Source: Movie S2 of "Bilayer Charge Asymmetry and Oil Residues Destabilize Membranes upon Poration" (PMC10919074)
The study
The authors make giant unilamellar vesicles (GUVs, cell-sized synthetic lipid bilayers, no cells) with charged lipid distributed equally or unequally between the two leaflets, and test how this affects membrane stability. One way they change the charge of one leaflet is to change the pH outside the vesicle only.

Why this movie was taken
It is a single-vesicle experiment. A GUV of POPC with 20 mol % POPG (anionic), electroformed in 200 mM sucrose at pH 7, sits in a dead-end side channel of a microfluidic device, shielded from flow, while the outside solution is exchanged. Green is NBD-PG (1 mol %), a fluorescent lipid marking the membrane; grey is phase contrast. The caption does not state the exchange; from the text and frames this is most likely the external pH being raised from 3 back to 7. Single panel; printed clock 00:00 to 05:19 (min:s), 125 frames, roughly 2.6 s apart if evenly spaced. No scale bar.

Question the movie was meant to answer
Does the shape of the vesicle membrane change while the external pH is changed, and if so how and when?

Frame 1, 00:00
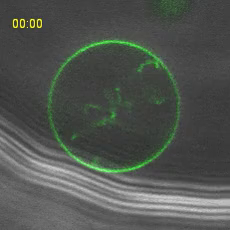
The system is a single giant vesicle: a lipid bilayer of mostly neutral POPC with 20 mol % anionic POPG, enclosing sucrose at pH 7, with NBD-PG tracing the membrane. With no cytoskeleton or proteins, its shape depends on membrane area, enclosed volume, tension and the bilayer's preferred curvature. That preference shifts when the two leaflets differ. Acid outside would protonate some PG phosphates in the outer leaflet, while the inner leaflet stays charged as long as the lumen remains near pH 7. Charged headgroups repel one another and take up more room, so the more charged inner leaflet should favour bending toward the lumen. The experiment probably restores external pH from 3 to 7, recharging the outer leaflet and testing whether that bending reverses.

The vesicle already stores membrane internally. Its outer contour is smooth and nearly circular, while thin, tightly kinked NBD-PG-labelled strands lie in the lumen; one meets the bounding membrane, and the others appear as short, blurred pieces, probably where they cross the focal plane. These are most likely inward tubes, and the smooth contour suggests they hold the excess area. Acid outside would favour them, but it is not the only possible cause: freshly electroformed DOPC/DOPG vesicles form inward tubes when osmotically deflated, without any pH difference, because electroformation itself leaves the leaflets unequal (PMC6081385). One frame cannot show which asymmetry made these tubes, or whether every strand is still connected to the outer membrane.

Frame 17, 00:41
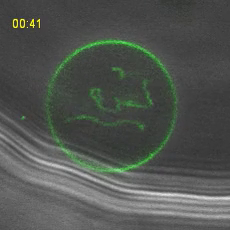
The vesicle keeps its excess membrane in inward tubes, with no sign yet that its preferred curvature has reversed. The NBD-PG-labelled strands bend and rearrange every few seconds, as expected for thin, soft tubes driven by thermal motion. Until about 00:30 they are tightly kinked; by 00:33 and 00:41 some lie in the focal plane as long continuous threads, one spanning more than half the vesicle's diameter and one running to the bounding membrane at 00:33. This supports the earlier reading that the short pieces were sections through longer tubes. It does not show that the tubes have grown, because tubes also move in and out of the focal plane.

Membrane is stored in a compact form as well. A very bright spot sits just inside the bounding membrane near the chamber wall at 00:18–00:20 and again at 00:30–00:36, between views without it. It probably moves in and out of focus, and its brightness suggests several folded bilayers, such as a coiled tube, a small bud or an inclusion.

The outer contour stays nearly circular and about the same size, with no outward buds. The tubes' slack, crooked paths suggest that membrane tension remains low. Fresh solution probably reaches this dead-end channel mainly by diffusion, so the outer leaflet may not yet have been recharged enough to matter; the frames do not report pH directly.

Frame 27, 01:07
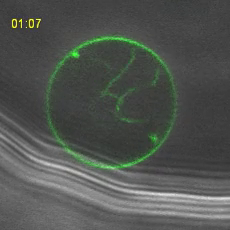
The vesicle still stores membrane inside, both in slender tubes and in compact structures. A bright NBD-PG spot is again on the luminal side of the bounding membrane near the chamber wall from 00:54, in almost the same place as the spot seen at 00:18–00:20 and 00:30–00:36, so it is probably the same structure returning to focus rather than a new one. It then moves along the membrane by about 30° away from the wall. A second spot, near the opposite side from 00:59, moves about 10° in the opposite sense, so in-plane rotation of the vesicle alone cannot explain their motion; by 01:07 the first is dimmer and sits slightly deeper in the lumen.

Their brightness suggests several folded bilayers. That one was present so early weakens the idea that these are tubes newly shortening into buds as the outer leaflet regains charge; coiled tubes or inclusions drifting through focus fit at least as well, and no tube is seen collapsing into a spot.

From 00:46 one long tube repeatedly reaches the bounding membrane, supporting continuity with it, and the tubes run straighter, with fewer tight kinks than in the first half minute. That could mean slightly wider tubes, which resist bending more, or a small rise in tension, but they still bend and reorient. The outer contour stays round, unchanged in size and free of outward buds, so curvature reversal is not yet evident.

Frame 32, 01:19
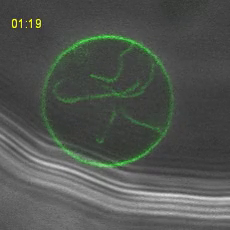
The vesicle still holds its excess area as inward tubes, and more of them can now be seen joining the bounding membrane. By 01:19 tubes reach it at two or three sites on the side away from the chamber wall, supporting the view that they are continuous with the outer bilayer and could return area to it.

The compact spots now look less like stable buds. They fade, brighten and shift between successive frames. The one on the tube-bearing flank is followed by a tube meeting the membrane at about the same place, so it was probably a tube base or coil seen partly end-on.

At 01:19 the tubes trace smoother arcs with fewer kinks. Wider tubes resist bending more, so they may be widening as recharging of the outer leaflet weakens the inward curvature preference. Their width is not resolved, though, and a change in focus could also expose longer, smoother stretches. The contour remains round, with no clear size change or outward bud.

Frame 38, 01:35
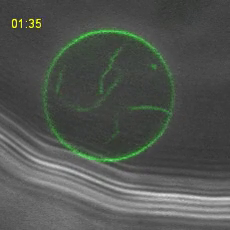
The vesicle still keeps its excess membrane as inward tubes, and the bilayer's fluidity lets those tubes wander. The tube on the flank away from the chamber wall reaches the bounding membrane in every view, but its base moves back and forth along the contour. A second tube's base also shifts, and the angle between the two keeps changing, so in-plane rotation alone cannot explain it. Their necks probably slide through the fluid bilayer, although out-of-plane rotation could contribute.

The smoother arcs seen at 01:19 are retained: a few gentle corners appear at 01:25–01:27, but the tight kinks of the first half minute have not returned, although the total tube length in focus is as great as before. Tubes that resist bending more are probably wider, so this keeps open the idea that they are slowly widening. Slightly higher tension, or simply less crowded tubes, would look the same, and their width is not resolved. At 01:35 a bright luminal spot sits where a short tube was seen at 01:32, so it is probably that tube seen end-on rather than a new bud.

The vesicle drifts slightly away from the wall, perhaps in weak residual flow, but stays round and unchanged in size, without outward buds. Any recharging of the outer leaflet has not yet visibly reversed the inward curvature.

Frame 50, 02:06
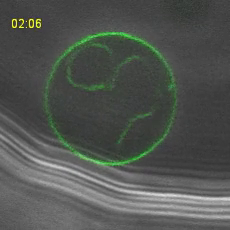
The vesicle still stores membrane as inward tubes, with no visible switch to outward bending, but less of that tube membrane is now in view. The tube length in focus falls from about 2.5 vesicle radii at 01:22–01:35 to about 1.6 radii at 01:38–02:06. The flank tube anchored in the bounding membrane contributes: it shows less and less of its length up to 01:50 and is no longer seen in focus from 01:56. Area may be beginning to return to the surface, but tubes could equally have tilted out of the focal plane, and the outer contour has not measurably grown.

Elsewhere, long tubes remain. By 02:01–02:06 they trace a broad loop and open curves, continuing the smoother form seen since about 01:19. Two stretches repeatedly cross or lie side by side near the vesicle's centre. Their facing surfaces are the charged inner leaflet, which should repel, so this is more likely chance overlap or one folded tube than adhesion. The spot near the flank appears as a short rod at 01:56, supporting its reading as a tube section.

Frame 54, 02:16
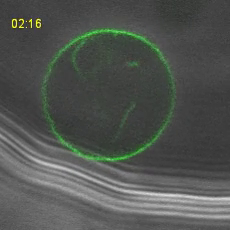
The vesicle still stores membrane in inward tubes, but much less tube length lies in focus by 02:16: about 0.8 vesicle radii, against about 2 at 02:06. The broad loop opposite the flank shortens to an arc that appears to join the bounding membrane at 02:14–02:16. This could be a tube drawing back into the surface, but the tube nearer the wall argues for caution: it fades almost completely by 02:14, then reappears at 02:16. Its fading therefore reflects tilting or drifting out of the focal plane, and the same may be true of the loop. The bounding membrane stays sharp, so the section itself has not obviously left the equator.

A compact bright spot on the flank membrane at 02:09 is gone by 02:11, too brief to count as a stable bud; it is probably a tube base or coil passing through focus.

The contour stays as round as before, with no outward bud. Its unchanged size is weak evidence against retraction, since such thin tubes probably hold only a few per cent of the total area.

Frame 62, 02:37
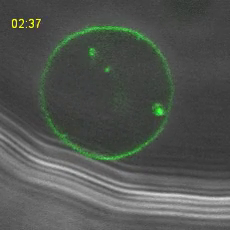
The vesicle's internal membrane now appears as short, bright pieces rather than long tubes. The tube length in focus falls further, to roughly 0.4 vesicle radii at 02:20–02:40, while the bounding membrane remains sharp, so the decline seen since about 01:40 is more than one tube tilting away. The curved tube opposite the flank is still long at 02:19, but from 02:24 NBD-PG marks mainly spots and short rods. These lengthen and shrink between views, as at 02:29 and 02:34, so some are still tubes crossing the focal plane. Shortening tubes would explain the trend; tubes collecting above or below the section would too.

The flank structure is different. It appears bright at 02:24, blurs at 02:27–02:32 and returns at 02:34–02:37 as a bright core with a dimmer surround. If it is the same body throughout, it outlasts the earlier flickering spots, and is probably a coiled tube or cluster of small buds, though a drifting inclusion remains possible. A faint, broad NBD-PG haze also hovers near the middle of the lumen, so some larger membrane body probably lies out of focus there.

The contour becomes slightly flattened and uneven from 02:27, consistent with low tension and perhaps with area returning to the surface. Its size barely changes, and no persistent outward bud forms.

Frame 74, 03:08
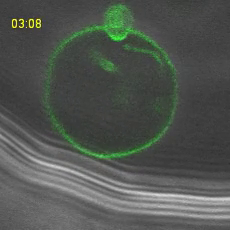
The vesicle now bears a rounded membrane body that bulges beyond its formerly smooth contour. It begins as a faint NBD-PG haze just inside the contour on the side away from the wall (02:39–02:52), straddles the contour by 02:58 and is bright by 03:03–03:08, with a rounded luminal end that indents the lumen. That gradual sharpening suggests that it lay outside the focal plane and then moved toward the vesicle's equator, so its birth is not seen. An external vesicle in contact is a plain explanation: out-of-focus NBD-PG-labelled membrane already lay outside the vesicle at 00:00–00:07, so neighbours are present. An outward bud, which recharging of the outer leaflet would favour, remains possible, since no neck is resolved.

Inward tubes persist: at 02:45–02:47 a long one runs between the central bright piece and the flank, and at 03:00–03:08 a tube reaches the flank membrane. Even so, the length in focus stays at about one vesicle radius or less, below the two or more of the first minutes. The central piece now appears as a broader rod, perhaps a widening tube, though defocus could thicken it. The haze in the middle of the lumen persists. The main contour barely changes size.

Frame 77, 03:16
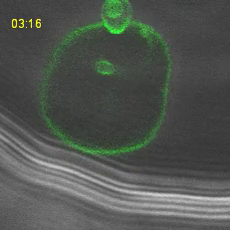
The vesicle's stored membrane is now wide enough to show a lumen, which supports a weakening preference for inward bending. The central structure remains a blurred rod through 03:13, then becomes a small closed NBD-PG outline around a dimmer interior at 03:16. Defocus alone would not produce that outline, so it is probably a widened tube or an inward bud, as expected if recharging of the outer leaflet no longer favours very thin tubes. It could also be a separate internal vesicle turning into focus.

The main membrane loses its rounded form, with one side flattened by 03:16. This suggests slack area, perhaps returned from the tubes, although weak flow could also deform such a soft vesicle. The flank tube shortens, reappears with a swollen tip at 03:13, then blurs, so its retraction is unproven.

The body straddling the contour is now a hollow, membrane-bound compartment with brighter material inside. Its bright luminal edge may be two membranes pressed together, keeping an adherent vesicle as plausible as an outward bud.

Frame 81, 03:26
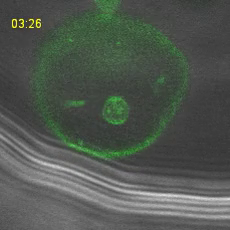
The vesicle's internal membrane store now includes at least one wide tube or elongated bud, the best evidence so far that preference for very thin inward tubes has weakened. The small closed outline at 03:16 becomes a pear shape with a fainter tail at 03:18, then a curved tube with two resolved walls at 03:21. This makes a separate round internal vesicle less likely. The outer leaflet may be regaining charge, reducing the leaflet difference that stabilised narrow tubes, though pH is not reported and a wide tube could have existed earlier out of view. The ring at 03:23 may be the same tube seen end-on.

A second compartment sharpens into a round body with bright inclusions by 03:26. It emerges from the faint haze that has hovered near the middle of the lumen since before 02:40, so it is an older body coming into focus, not a new one.

The flattening at 03:16 was transient: the contour rounds by 03:21, then becomes broader and angular by 03:26, about a tenth wider than before. Such broadening is too large for stretching alone, so the vesicle must have slack area or be pressed flatter. Returned tube area could contribute, but the blurred upper membrane shows that the optical section has also changed. The body attached on the side away from the wall is still there, now out of focus as a blurred column.

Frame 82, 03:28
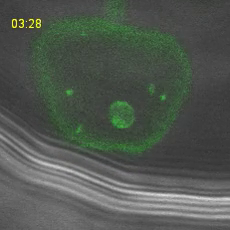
The vesicle is now floppy enough for its whole outline to change within about two seconds, so it has slack membrane to spare. The side away from the wall, domed at 03:26, is broad and nearly flat by 03:28. That is too fast for substantial water loss, so existing excess area is probably being redistributed by residual flow or undulation. Some of it may have come from the tubes, but NBD-PG now forms a wide, blurred band almost all round, so the section likely misses the equator and the outline cannot measure area.

The body attached on that side, in focus until about 03:21, now shows only as a broad, blurred column. It moves with the flattened membrane and stays attached while the vesicle deforms. Whether it is an adherent neighbour or an outward bud, its junction is too blurred to tell.

The rod is replaced by a compact spot nearby, probably the same tube seen end-on, and further small spots lie near the opposite flank, so some tube membrane remains. The round internal body persists, with its bright contents rearranged toward the wall side, so it is a stable compartment rather than a passing tube section.

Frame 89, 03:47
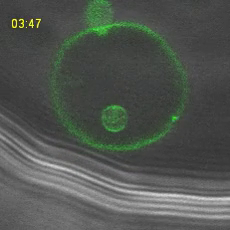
The vesicle recoils quickly from its largest distortion, then rounds more slowly. One shoulder is drawn out away from the wall until 03:34, when the outline is about a third longer than it is high; by 03:36 the shoulder is gone and the excess is about 13%, falling to about 6% by 03:47. The fast step favours release from flow or a pull over bulk water loss, and shows that the distortion was reversible. The membrane band is sharper than at 03:28 but still broader than in the first three minutes, so the section is not fully back at the equator and area cannot be compared.

Few inward tubes remain in view. A short tube touches the membrane at 03:41, is a rod at 03:44 and is out of view at 03:47. Together with the near-empty lumen, this fits retraction as the outer leaflet regains charge, but tilting out of focus could mimic it. A bright spot stays at the membrane, as it has since about 03:28, probably a tube remnant or a compact bud.

The attached body persists on the side away from the wall, still out of focus, and meets the vesicle at a bright wedge that dents inward by 03:47. This could be a neck or an adhesion site. The internal round body, with its moving contents, remains intact.

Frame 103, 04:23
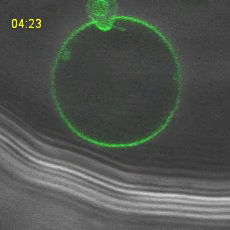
The vesicle settles into a nearly perfect sphere with most of its inward tubes gone from view, the clearest sign yet that it no longer favours narrow inward tubes. A short tube is back at 03:49, so its absence at 03:47 was a focus effect; after that almost none is seen in the lumen. The contour is nearly round by 03:49–03:57, and the membrane is as sharp as at the start from 03:57–04:02, so the section is again near the equator, where long tubes once crossed. The lumen there is almost empty from 04:02, while the bounding membrane is as bright as before, so bleaching does not explain the loss.

That strengthens the case for retraction, with a puzzle. The sphere's radius is within 1% of its early value, so little area has been added to it and swelling by water entry is not evident. Either the tubes held little area, or some of it is still stored outside the section. Small spots and clumps along the membrane come and go, probably tube remnants or small buds.

The attached body returns to focus as a rounded compartment with nested membranes, whose end indents the vesicle as a bright bowl by 04:18–04:23, much as at 03:10–03:16. Two bilayers pressed together would explain that brightness, so it is more likely an adherent neighbouring vesicle than an outward bud. A short thread beside it is probably a residual tube.

The internal round body is sharp until 03:49, blurs at 03:52 and fades by about 04:02, so it left the focal plane rather than dissolving.

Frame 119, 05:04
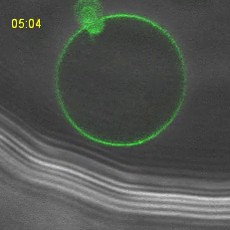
The vesicle remains a smooth sphere with almost no inward tubes in the section, as expected if outer-leaflet recharging has largely removed the leaflet difference that favoured them. The short thread is gone by 04:30. At 04:33–04:36 an NBD-PG-labelled clump on one flank shifts about 20° along the membrane toward the adherent compartment, while a bright spot on the opposite flank moves only a few degrees. In-plane rotation would carry both equally, so the clump probably slid through the fluid bilayer or the vesicle tilted. Both are out of view by 04:43; their absorption is unproven. The near-equatorial lumen has now been almost clear for about a minute, far longer than the brief tube disappearances seen earlier, which strengthens the case for retraction.

The section does not show everything, however: a very faint haze in the wall-side half of the lumen at about 04:46–04:56 probably marks the internal round body lying out of focus, and tubes could be hidden there too. The absence of new outward tubes or buds suggests near balance, rather than a reversed preference. The diameter is unchanged and the contour unbroken, so the membrane remains intact.

The neighbouring compartment slides along the vesicle and blurs, but still indents it, so contact has outlasted the visible tubes. Faint membrane beneath it from 04:59 to 05:04 may be a tube remnant.

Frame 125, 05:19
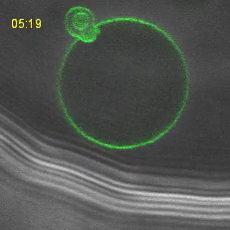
The vesicle ends as a smooth, intact sphere with a clear near-equatorial lumen, consistent with a membrane that no longer favours narrow inward tubes. The faint membrane beneath the contact site flickers until 05:12, is barely visible at 05:14 and is gone from view by 05:17. It may have been the last tube remnant, but it could have left focus or been covered as the compartment shifted. The diameter stays unchanged and no new outward buds appear, so the leaflets are probably near balance again.

The neighbouring compartment comes into focus at 05:17–05:19 as a round membrane enclosing a smaller vesicle, with a lobe pressed into the main vesicle. Nested membranes support a pre-existing multivesicular neighbour over a fresh bud, although a hidden neck cannot be excluded.

Overall, the membrane did change shape. Inward tubes were abundant for about the first 100 seconds, first tightly kinked and then smoother; the length in focus then fell, with most of it gone by about 02:30, and the last tubes left view after a floppy phase at 03:26–03:47. Their absorption into the surface is plausible, but was never directly seen, and the vesicle's unchanged radius means that little of their area can be shown to have returned.

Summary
The vesicle is a fluid POPC/POPG bilayer whose shape depends on area, volume, tension and leaflet asymmetry. With acid outside, outer PG is probably partly protonated while inner PG stays charged, which favours bending into the lumen. NBD-PG marks thin inward tubes at 00:00, as that would predict, although electroformed PG vesicles can form such tubes without any pH difference (PMC6081385). The tubes wander, some are anchored in the bounding membrane (00:33, 01:35), and they become lastingly smoother after the first minute. The tube length in focus stays near 2.4 vesicle radii until about 01:40, then falls to about 1.5 at 01:40–02:00 and 0.4 at 02:20–02:40, while the outer contour stays round. Single tubes are still seen to 03:13, and by 03:16–03:21 one structure shows two resolved walls, perhaps a widened tube. The vesicle is floppy and angular at 03:26–03:34, loses its drawn-out shoulder by 03:36 and is round by about 03:49–03:57. The near-equatorial lumen is almost clear from 04:02 to the end. At 05:19 the vesicle is a smooth, intact sphere whose radius is within about 1% of its early value. Recharging of the outer leaflet probably removed the inward bending preference.

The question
Yes, the membrane changes shape, and the movie answers the question partly. Inward tubes are abundant from 00:00 to about 01:40, decline in view between about 01:40 and 02:40, persist singly to 03:49, and are almost absent from the section from 04:02. The contour is strongly distorted at 03:26–03:34, after most of the decline. The membrane is equally sharp and bright early and late, so neither bleaching nor a simple focus error explains the empty lumen. The mechanism is not shown: no tube is followed as it merges into the surface, tubes outside the section would be missed, the sphere does not measurably grow, and pH is not reported, so timing relative to the exchange is unknown. A companion movie of a vesicle of the same composition stays round and tube-free for nearly four minutes, so tubes are not universal in these vesicles; without its stated conditions it cannot settle the cause. No outward tubes clearly form.

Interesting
First, the tubes become smoother within the first minute and a half, before most are lost from view, and one structure later appears wide enough to show a lumen (03:16–03:21). Weakening leaflet asymmetry could widen tubes, which then resist bending, before retraction. Confidence in the smoothing is moderate and in the cause low: tension or less crowding could do the same, and the wide structure could be older. Super-resolution or calibrated tube fluorescence, combined with an external pH dye, would relate width to pH.

Second, the vesicle becomes briefly floppy around 03:26–03:34, then returns to a sphere of its original size. Returned tube area should leave it floppy unless it swells, and no swelling is measurable, so flow or a pull during the exchange may have caused the distortion, with the spare area hidden outside the section. Confidence is low. Fast z-stacks with a flow tracer and a constant-pH exchange control would separate these.

Third, a multivesicular compartment comes into focus at 02:58 and stays attached, indenting the vesicle through 05:19, although like-charged membranes should repel. Labelled membrane already lay outside the vesicle at 00:00, so an adherent neighbour is more likely than a fresh bud, but a hidden neck is possible. Attachment is fairly certain, its origin is not. Bleaching NBD-PG in the compartment would test continuity: recovery from the main membrane would indicate a neck.

